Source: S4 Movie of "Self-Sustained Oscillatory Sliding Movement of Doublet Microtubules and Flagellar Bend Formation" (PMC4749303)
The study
The author strips bull spermatozoa of their plasma membrane and midpiece mitochondrial sheath with Triton X-100 and DTT, then adds ATP to reactivate the motile apparatus. He films how doublet microtubules slide in the flagellum and how this relates to bending, at different calcium concentrations.

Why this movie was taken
Earlier work on these models described fibres (doublet microtubules bound to outer dense fibres) that come out of the flagellum and form loops at the midpiece. It distinguished two types of sliding, called synchronous and metachronal; this movie is of a flagellum in which both are studied. It is a single-panel phase-contrast view (100x objective) of one demembranated sperm, with no fluorescent marker or label. Free calcium was probably 10⁻⁹ M, as in the matching figure. The camera recorded 60 images per second, but the time between movie frames is not stated; no clock or scale bar is shown.

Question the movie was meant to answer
How do the fibres of the midpiece behave over time, and is there any relation between the movements of different fibres on the same flagellum?

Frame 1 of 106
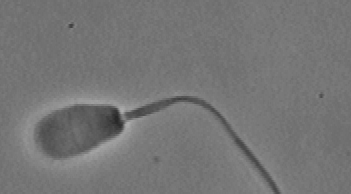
This is a bull sperm reduced to its motor: the head still carries a flagellum, but without the plasma membrane or midpiece mitochondrial sheath. Inside, nine doublet microtubules surround a central pair, and each doublet is coupled to an outer dense fibre in the midpiece. Dynein on one doublet uses the added ATP to walk toward the base of its neighbour, so the two slide past each other. In intact sperm, the connecting piece at the neck anchors the fibres and other linkages hold the bundle together, so sliding becomes bending, and dyneins on opposite sides are thought to take turns to produce the beat. With the sheath gone, a fibre pushed toward its anchored base could buckle outward as a loop, making sliding directly visible. The experiment asks whether different fibres do this independently or in a coordinated way, and how that relates to bending.

For now, the fibres remain gathered in one bundle, with no loop resolved beside the midpiece. The flagellum leaves the neck nearly straight and broad, then narrows into a smooth bend and runs straight out of the field. That curvature implies some displacement between doublets if they are anchored at the base, but one frame cannot show whether dyneins are actively driving it. The pale neck gap may be phase halo, so it is not proof of a broken anchor.

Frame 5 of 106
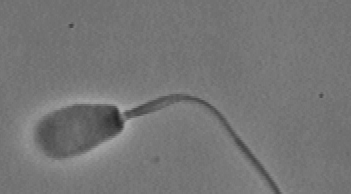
The fibre bundle is starting to loosen in the distal midpiece, the first hint that its doublets are sliding. Over these frames the midpiece gradually arches toward the convex side of the bend, and the crest shifts slightly toward the head. One edge on that convex side becomes a distinct dark strand, while the material on the concave side turns paler and the bundle looks wider just before the bend. The neck and the straight distal flagellum barely move, so this is a local change rather than the whole flagellum swinging.

Probably dyneins are pushing one or more fibres toward the head. If those fibres are still held at the neck, the extra length has nowhere to go and bows outward. No open loop has formed yet, and a slight roll of the bundle or a focus change could also make the strands look separated, so growth of a gap would be the deciding evidence.

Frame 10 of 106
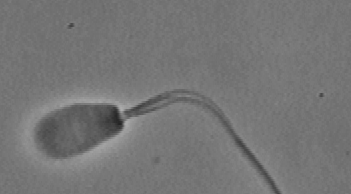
The fibre bundle has now split into a loop, strong evidence that a doublet and its outer dense fibre are sliding. A thin fibre on the convex side lifts away from the rest, and the gap widens over successive frames, which makes a focus flicker unlikely and supports the earlier reading. The split first becomes clear in the midpiece before the bend, then opens over the crest and extends past it. The fibre remains joined to the bundle near the neck and again in the distal flagellum, so it bows rather than peels off.

A fibre taking this wider path around the bend needs extra length, which most likely comes from dyneins pushing it headward against its basal anchor. Compression in the bend probably helps it buckle outward. The distal flagellum hardly changes course, so local sliding is going into the loop with little new bending. Only one loop is clear, so coordination between fibres cannot be judged yet.

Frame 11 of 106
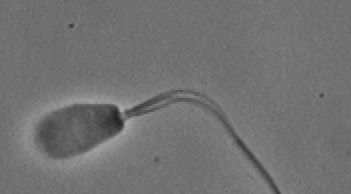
The loop is lengthening toward the tail tip as the separated fibre pulls clear of the bundle on the distal side of the bend. Over the crest the gap widens only a little, but beyond it the pale space reaches farther along the descending limb, and the outer fibre there stands slightly farther out. The fibre still rejoins the bundle at about the same place, and neither the neck nor the straight distal flagellum shifts, so the fibre is bowing within an almost fixed span.

More fibre length is probably still being pushed headward into this span by dynein, with side links to neighbouring doublets stretching or letting go as the fibre bows. Distal spread could mean that sliding itself is propagating, or simply that a growing buckle is redistributing its slack; one step cannot separate these. The overall bend hardly changes, so separation again outpaces bending. No second loop is resolved.

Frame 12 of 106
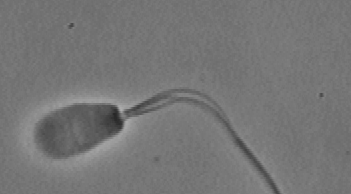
The separated fibre continues to bow outward slowly, consistent with dyneins still feeding length headward into the loop. The gap widens slightly over the crest and along the start of the descending limb, while the neck and straight distal flagellum hold their positions. The bundle on the concave side keeps nearly the same curve, so the added displacement again appears mainly as separation rather than bending.

The midpiece nearer the neck may also be dividing: a pale slit runs between a thick convex strand and a thinner concave one, slightly clearer than before. It does not line up simply with the gap over the crest, and the thick strand seems to thin where that gap begins. Some fibres may therefore cross from the convex strand into the concave bundle, meaning more than one fibre group is being displaced. Overlap in projection could give the same appearance, so this is not yet a second loop or evidence of coordination.

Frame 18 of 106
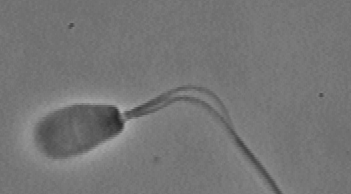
The separated fibre is bowing farther, and its loop is becoming lopsided toward the tail. Its crest moves gradually tailward and slightly outward, and the gap widens most along the descending limb. There the fibre now curves more steeply back into the bundle, and the visible split reaches somewhat farther tailward before the two merge. The bundle under the crest and the visible distal flagellum keep almost the same course.

This shape fits dyneins distal to the junction pushing the fibre headward while side links there still hold it, so new slack buckles just ahead of that point. Some slack may also be moving over from the neck side: the proximal convex strand flattens as the crest shifts, so tailward displacement of the loop need not mean that dynein activation is travelling.

The base is not quite still. The thick convex strand swings back toward the concave side and the head tilts by about one degree with it, so some sliding may be turning into a small bend at the neck. The slit nearer the neck narrows rather than opening, which weakens my suggestion that a second fibre group was being displaced. One loop dominates, and coordination between fibres remains untested.

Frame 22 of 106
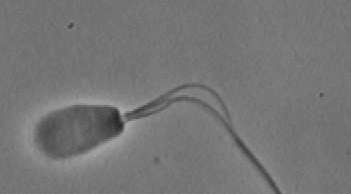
The main loop keeps growing, and the slit between fibre groups nearer the neck reopens as the whole proximal midpiece bends toward the concave side. The separated fibre rises slightly farther above the crest and steepens its descent, still rejoining at nearly the same point, so dyneins are probably still pushing length headward into it.

Meanwhile the thin concave strand sags, then climbs more steeply to the crest. The thick convex strand swings the same way by about half as much and the head tilts by about one degree, so only part of the sag is true separation between the groups. Still, the slit clears again, reversing its recent narrowing and reviving the idea of a second displaced fibre group.

A headward push on concave-side fibres could both bow them out and bend the base this way. Alternatively, the base may be bending passively under load from the first loop, or the bundle may be rotating slightly. The two changes overlap in time, but a small, incompletely resolved gap cannot yet establish coordinated sliding. The visible distal flagellum holds its course, so the response remains confined to the neck, the midpiece and the bend.

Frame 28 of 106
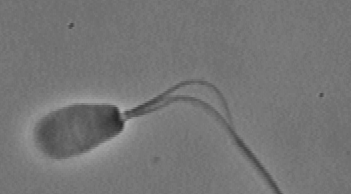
The two displacements now part ways: the main loop keeps growing while the concave strand near the neck retracts. The separated fibre rises farther above the crest and its descending limb steepens, still meeting the bundle near the same point, as expected if dyneins keep pushing length headward into the loop. Over the same interval the concave strand flattens back and the slit narrows slightly without closing. The thick convex strand swings the same way and the head tilts back by a little over one degree, so most of this change is the proximal midpiece unbending toward the convex side.

The concave displacement and the basal bend are therefore reversible together. Dyneins acting on that group may have released, letting elastic fibres recoil, or sliding there may have reversed. A passive sag caused simply by load from the growing loop is now less likely, since the sag eases as the loop enlarges, but slight rotation of the bundle remains possible. The opposite trends hint that fibre groups can move out of step, though one small retraction cannot show alternation. The visible distal flagellum still holds its course.

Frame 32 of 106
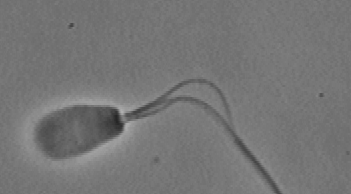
The concave-side fibre group near the neck is bowing out a second time, so its displacement looks repeatable rather than a single slip. Over these frames the thin concave strand sags away from the thick convex one again, and the slit between them clears and reaches closer to the neck. Dyneins on this group have probably resumed pushing it headward, although slight rotation of the bundle could contribute.

The main loop keeps growing, somewhat more slowly. Its gap over the crest gains roughly a tenth because the fibre itself rises, while the bundle beneath stays in place, so length is probably still being fed headward into the loop.

The proximal midpiece also tilts toward the concave side at the neck and the head turns by about one degree with it, as it did during the first bowing, while the visible distal flagellum holds its course. The concave displacement therefore appears coupled to basal bending. The two fibre groups have now followed different time courses, one growing throughout and the other reversing, but whether they alternate still depends on the main loop retracting.

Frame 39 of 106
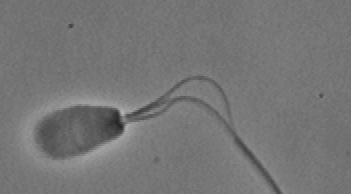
The concave-side fibre group near the neck is now forming a genuine small loop, while the main loop also keeps growing slowly. The thin concave strand sags steadily farther from the thick strand and then climbs steeply to rejoin the bundle just before the crest, and the slit between them becomes wide and clear. Because the middle of the strand bows away from the thick strand while its two ends stay joined to the bundle, headward pushing by dyneins against a held base explains this better than rotation of the whole bundle. The steep distal end repeats the main loop's lopsided shape, so slack probably collects just headward of a junction where side links still hold.

As the concave loop deepens, the proximal midpiece and head go on tilting the same way by nearly another degree, which again ties this group to bending at the base.

The main fibre rises slightly over the crest as the bundle beneath it barely moves. Both groups are lengthening together here, which argues against strict alternation: their sliding can overlap as well as diverge. The visible distal flagellum still holds its course.

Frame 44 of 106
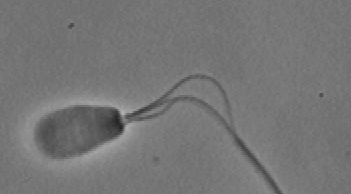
The two displaced fibre groups are now close to a shared hold: both loops stay open, and their growth has slowed sharply since the last interval. The main fibre's crest rises barely more than the small drift of the whole field, and its descending limb still meets the bundle at the same junction. The concave-side loop near the neck changes slightly more, with its sag reaching a little farther tailward and its climb back to the bundle becoming sharper.

Holding these bowed shapes without recoil suggests that dyneins, or side links at the distal junctions, are still resisting the elastic pull of the fibres. The small loop's sharper end is probably slack gathering against its junction, with little new sliding. Neither loop retracts as the other holds, so the pause adds no support for alternation. It could be a brief stall before one group releases, but nothing yet shows which. The distal flagellum keeps its course.

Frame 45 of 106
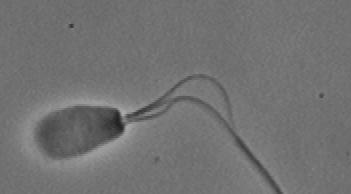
Both displaced fibre groups hold their bowed shapes over this single step, extending the pause without showing which, if either, will give way. The main fibre's crest and its junction with the distal bundle stay where they were, apart from a shift about as small as the drift of the whole field. The concave-side loop near the neck keeps its sag and its steep climb back to the bundle, and the head and distal flagellum do not turn.

Because bowed fibres should tend to spring straight, the lack of recoil still fits dyneins or side links at the distal junctions bearing their elastic load. One frame step is too short to separate a true stall from very slow sliding, and it adds nothing about whether the two groups are coordinated.

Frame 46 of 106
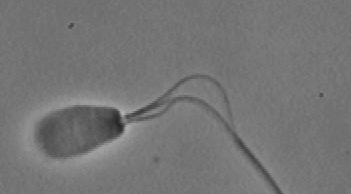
Both displaced fibre groups stay bowed for another step, so the pause continues and neither has begun to release. The main fibre's crest and steep descending limb shift headward only about as much as the field drifts, and the limb still meets the bundle at the same junction. The concave-side loop near the neck keeps its open slit and its steep climb back to the bundle, and the neck and distal flagellum do not turn.

The lack of recoil remains consistent with attached dyneins or surviving side links carrying the fibres' elastic load, but very slow sliding would look the same over one step. With both groups still, this interval cannot show whether their movements are linked. The useful sign will be which loop moves first, and whether the other responds.

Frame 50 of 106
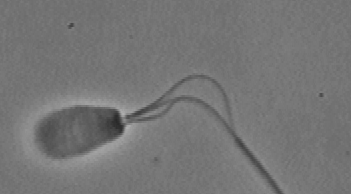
The main fibre has now come to a near-stall in sliding, while the concave-side group probably still creeps outward. Over these four steps the gap between the main fibre's crest and the bundle beneath it stays essentially unchanged, and the descending limb still meets the bundle at the same junction. The concave-side loop near the neck keeps its steep climb, but its sag deepens very slightly and the head tilts by a fraction of a degree in the same direction. That change is close to the limit of what these frames resolve, yet it continues the direction this group has followed since it began bowing again. The visible distal flagellum does not turn.

The earlier concave retraction took only a few frames, so an unsupported main fibre would probably have recoiled visibly by now. Attached dyneins or surviving side links are therefore probably still bearing its elastic load, though the movie cannot tell which. If the creep is real, the two groups are not pausing at quite the same time, and the concave one is reaching its limit later.

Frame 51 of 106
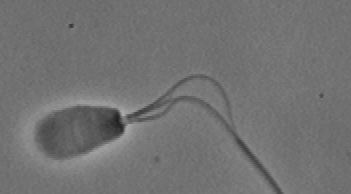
Both displaced fibre groups hold their bowed shapes for another step, so the near-stall in sliding continues with no sign of release. The main fibre keeps its gap above the bundle and meets it at the same distal junction. The concave-side loop near the neck keeps its sag and steep climb, with differences no larger than the slight drift of the whole sperm. The head, neck and distal flagellum do not turn.

For either loop to flatten while its base stays anchored, its extra length would have to slide back tailward past its distal junction. The steady shapes therefore suggest that this return path remains blocked, probably by attached dyneins or surviving side links, without showing that dyneins are still actively stepping. With neither group moving, this step gives no new evidence about whether their movements are linked.

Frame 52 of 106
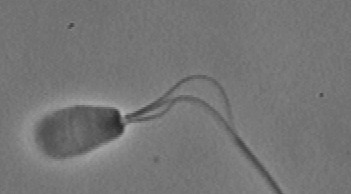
Both displaced fibre groups stay bowed for one more step, and neither has visibly begun to release. The main fibre keeps its gap above the bundle and still meets it at the same distal junction. The concave-side loop near the neck keeps its open slit and its climb back to the bundle, and any difference in its sag is too small to call a retraction. The head, neck and distal flagellum do not turn.

The near-stall therefore still fits attached dyneins or surviving side links carrying the fibres' elastic load, with little net sliding in either direction. Because both groups are still, this step says nothing new about whether their movements are linked.

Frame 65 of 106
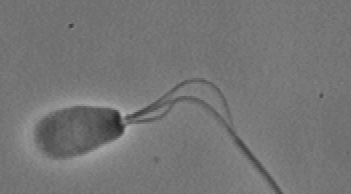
The main fibre has begun to retract, ending the shared hold: its crest sinks steadily and slowly toward the bundle, well beyond the slight drift of the field. The bundle beneath barely moves and the fibre still meets it near the same distal junction, so the gap narrows because the loop itself is losing length. With the base apparently held, that length is probably sliding back tailward past the junction. The slow decline suggests braked slippage, as attached dyneins or side links yield to the bent fibre's elastic pull; active sliding by opposing dyneins is also possible.

The concave-side group does the reverse, modestly. Its sag deepens and reaches farther tailward, and its climb back to the bundle sharpens, so it is probably still being pushed headward. Opposite trends now favour some coupling between the groups, perhaps through load carried by the shared bundle, but their earlier joint growth argues against obligatory alternation. The distal flagellum keeps its course, so this exchange produces little bending there.

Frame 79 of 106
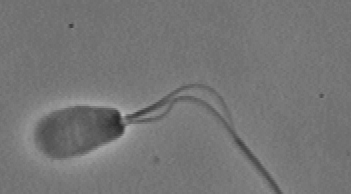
The main fibre keeps retracting at a slow, fairly even pace. Its crest sinks toward a nearly motionless bundle, and the gap over the crest loses roughly a quarter of its height. The fibre also lies back against the thick strand on the neck side, so the split now begins farther tailward, while its distal junction stays near the same place. With the base still apparently held, the fibre's surplus length is probably slipping tailward past that junction. The absence of a sudden snap supports a braked return, with attached dyneins or side links yielding gradually, though opposing dyneins could also be driving it.

The concave-side loop mostly holds its sag and sharp climb rather than growing in step. That weakens the reciprocal exchange I suggested last time: one group can shorten while the other stays nearly fixed, so any coupling is loose or delayed. The distal flagellum does not turn, so this reverse sliding still produces little bending there.

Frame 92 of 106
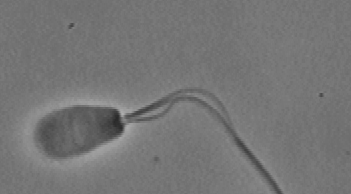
The main fibre is still retracting, and the concave-side loop now appears to be easing too. The main crest sinks steadily toward a nearly stationary bundle, and the gap over it loses roughly another third. Its descending limb closes against the bundle slightly nearer the head than before, as if the fibre were zipping back alongside its neighbours. With the base apparently held, its surplus length is probably still slipping tailward. The even pace again suggests attached dyneins or side links yielding gradually, though opposing dyneins could be drawing it back.

The concave strand's sag becomes a little shallower and its climb less steep, a change only just beyond the field's drift. Some of its stored length may therefore be returning, or the falling load from the main fibre may be letting it relax. Both groups shortening together, at very different rates, further weakens strict alternation and fits loose coupling, without proving a link. The neck and distal flagellum barely turn, so this return sliding still produces little bending.

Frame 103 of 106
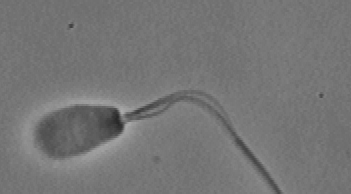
Both displaced fibre groups retract together at first, but the main fibre then stops short of closing and begins to lift again as the concave group gives way. Until about frame 100 the main fibre sinks farther over the crest and along its descending limb, losing roughly another third of its gap. In the last few frames that gap widens very slightly, with the bundle beneath it in place. The concave strand meanwhile lifts toward the thick strand, its climb to the bundle becomes gentler, and the slit narrows without closing, fastest in those same last frames.

The proximal midpiece swings back toward the convex side and the head tilts with it by nearly one degree. Basal bending is therefore reversing along with the concave group, as it did in that group's first brief retraction. Its stored length is probably slipping tailward past its junction as dyneins or side links release, though active reverse sliding remains possible.

The main fibre began retracting well before the concave group, so the two overlap with a delay rather than moving as one. The main fibre's turn suggests that its dyneins are pushing headward again before the loop has fully closed. Shared load or a common change in dynein activity could link the groups, but neither is proven.

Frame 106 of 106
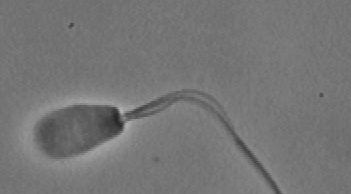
The concave-side fibre group is now retracting quickly while the main fibre has stopped retracting and lifts very slightly. Over just three steps the concave strand near the neck lifts toward the thick strand, its steep climb flattens into a gentle slope, and the slit shrinks to a thin line that is still traceable. The thick strand swings toward the convex side too and the head tilts by somewhat under one degree, so part of the strand's lift is the base unbending. The slit also narrows, however, so the groups are closing on each other. Slight rotation of the bundle cannot be excluded.

The concave group's stored length is probably slipping tailward as dyneins or side links let go, letting the bent fibre recoil, though active reverse sliding remains possible. The same combination, the midpiece arching toward the convex side as the main fibre rises, marked the start of the main loop's growth, so a new round of sliding may be starting.

The movie ends with both loops still partly open. Both groups slide reversibly, and the concave group's main excursion follows the main fibre's with a delay. That fits separate control with loose coupling better than strict alternation or movement in unison. Even large sliding turned the visible distal flagellum by less than two degrees, whereas the base bent and unbent.

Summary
In this demembranated bull sperm, dyneins use added ATP to slide doublets, with their outer dense fibres, past one another. The movie has no clock, so times are frame numbers. The fibres begin bundled (frame 1), loosen by frame 5 and split by frame 10, when one fibre bows out on the convex side of the bend. Held near the neck and at a distal junction, it probably buckles as dyneins push length headward. This main loop grows fast to about frame 30, then more slowly to a plateau at 44–51. It shrinks gradually from about 53 to 100, then stops short of closing and widens slightly by 106. A second group on the concave side nearer the neck bows weakly (18–22), draws back (22–28), then bows steadily to its largest at about 65–75. It eases from about 80 and retracts quickly after 101. The head and proximal midpiece tilt with this group; the visible distal flagellum turns by less than two degrees.

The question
The movie answers this partly. The fibres form loops at the midpiece that grow, pause and largely close. The two groups do not move as one: the concave loop's main excursion follows the main loop's by roughly 20 frames, about a fifth of the movie. They therefore lengthen together (32–44), move oppositely (52–65), shorten together (about 80–100), then diverge again (101–106). The early small concave bowing has no counterpart in the main loop. This argues against exact synchrony or strict alternation and favours separate sliding with a delay between groups. One cell and about one cycle cannot prove that the delay is regular or that one group drives the other. Whether either loop reflects synchronous or metachronal sliding is unresolved, because sliding along the distal flagellum is not visible.

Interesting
1. The main loop's distal junction stays nearly fixed from about frame 22 to 88. Scaled to a typical bull sperm head, it lies roughly where the midpiece should end. In another sperm from the same study, a loop likewise opens and closes against a fixed point where the flagellum abruptly thickens. The surviving fibrous sheath may clamp the fibres there. The fixed position is clear; the identity is a guess. Electron microscopy of the same cell, or local sheath digestion, could test it.

2. The main fibre opens faster than it closes, never snaps shut, and turns outward again before closing. Attached dyneins or side links may brake its elastic recoil, or opposing dyneins may drive it back. The asymmetry is clear, the final turn small, the cause uncertain. Removing ATP, or adding vanadate, at full loop size would help separate these.

3. Head tilt, over a range of nearly five degrees, follows the concave group's displacement almost exactly, including its early reversal, but follows the main loop poorly. Concave-side sliding may therefore drive basal bending, or basal bending may bow that group. Work on bovine sperm describes sliding within the neck coupled to head kinking (PMC8217517), which makes the first plausible. The association in this cell is strong; causation is uncertain. Repeating this comparison across many cells, and cutting one fibre by laser, would test it.

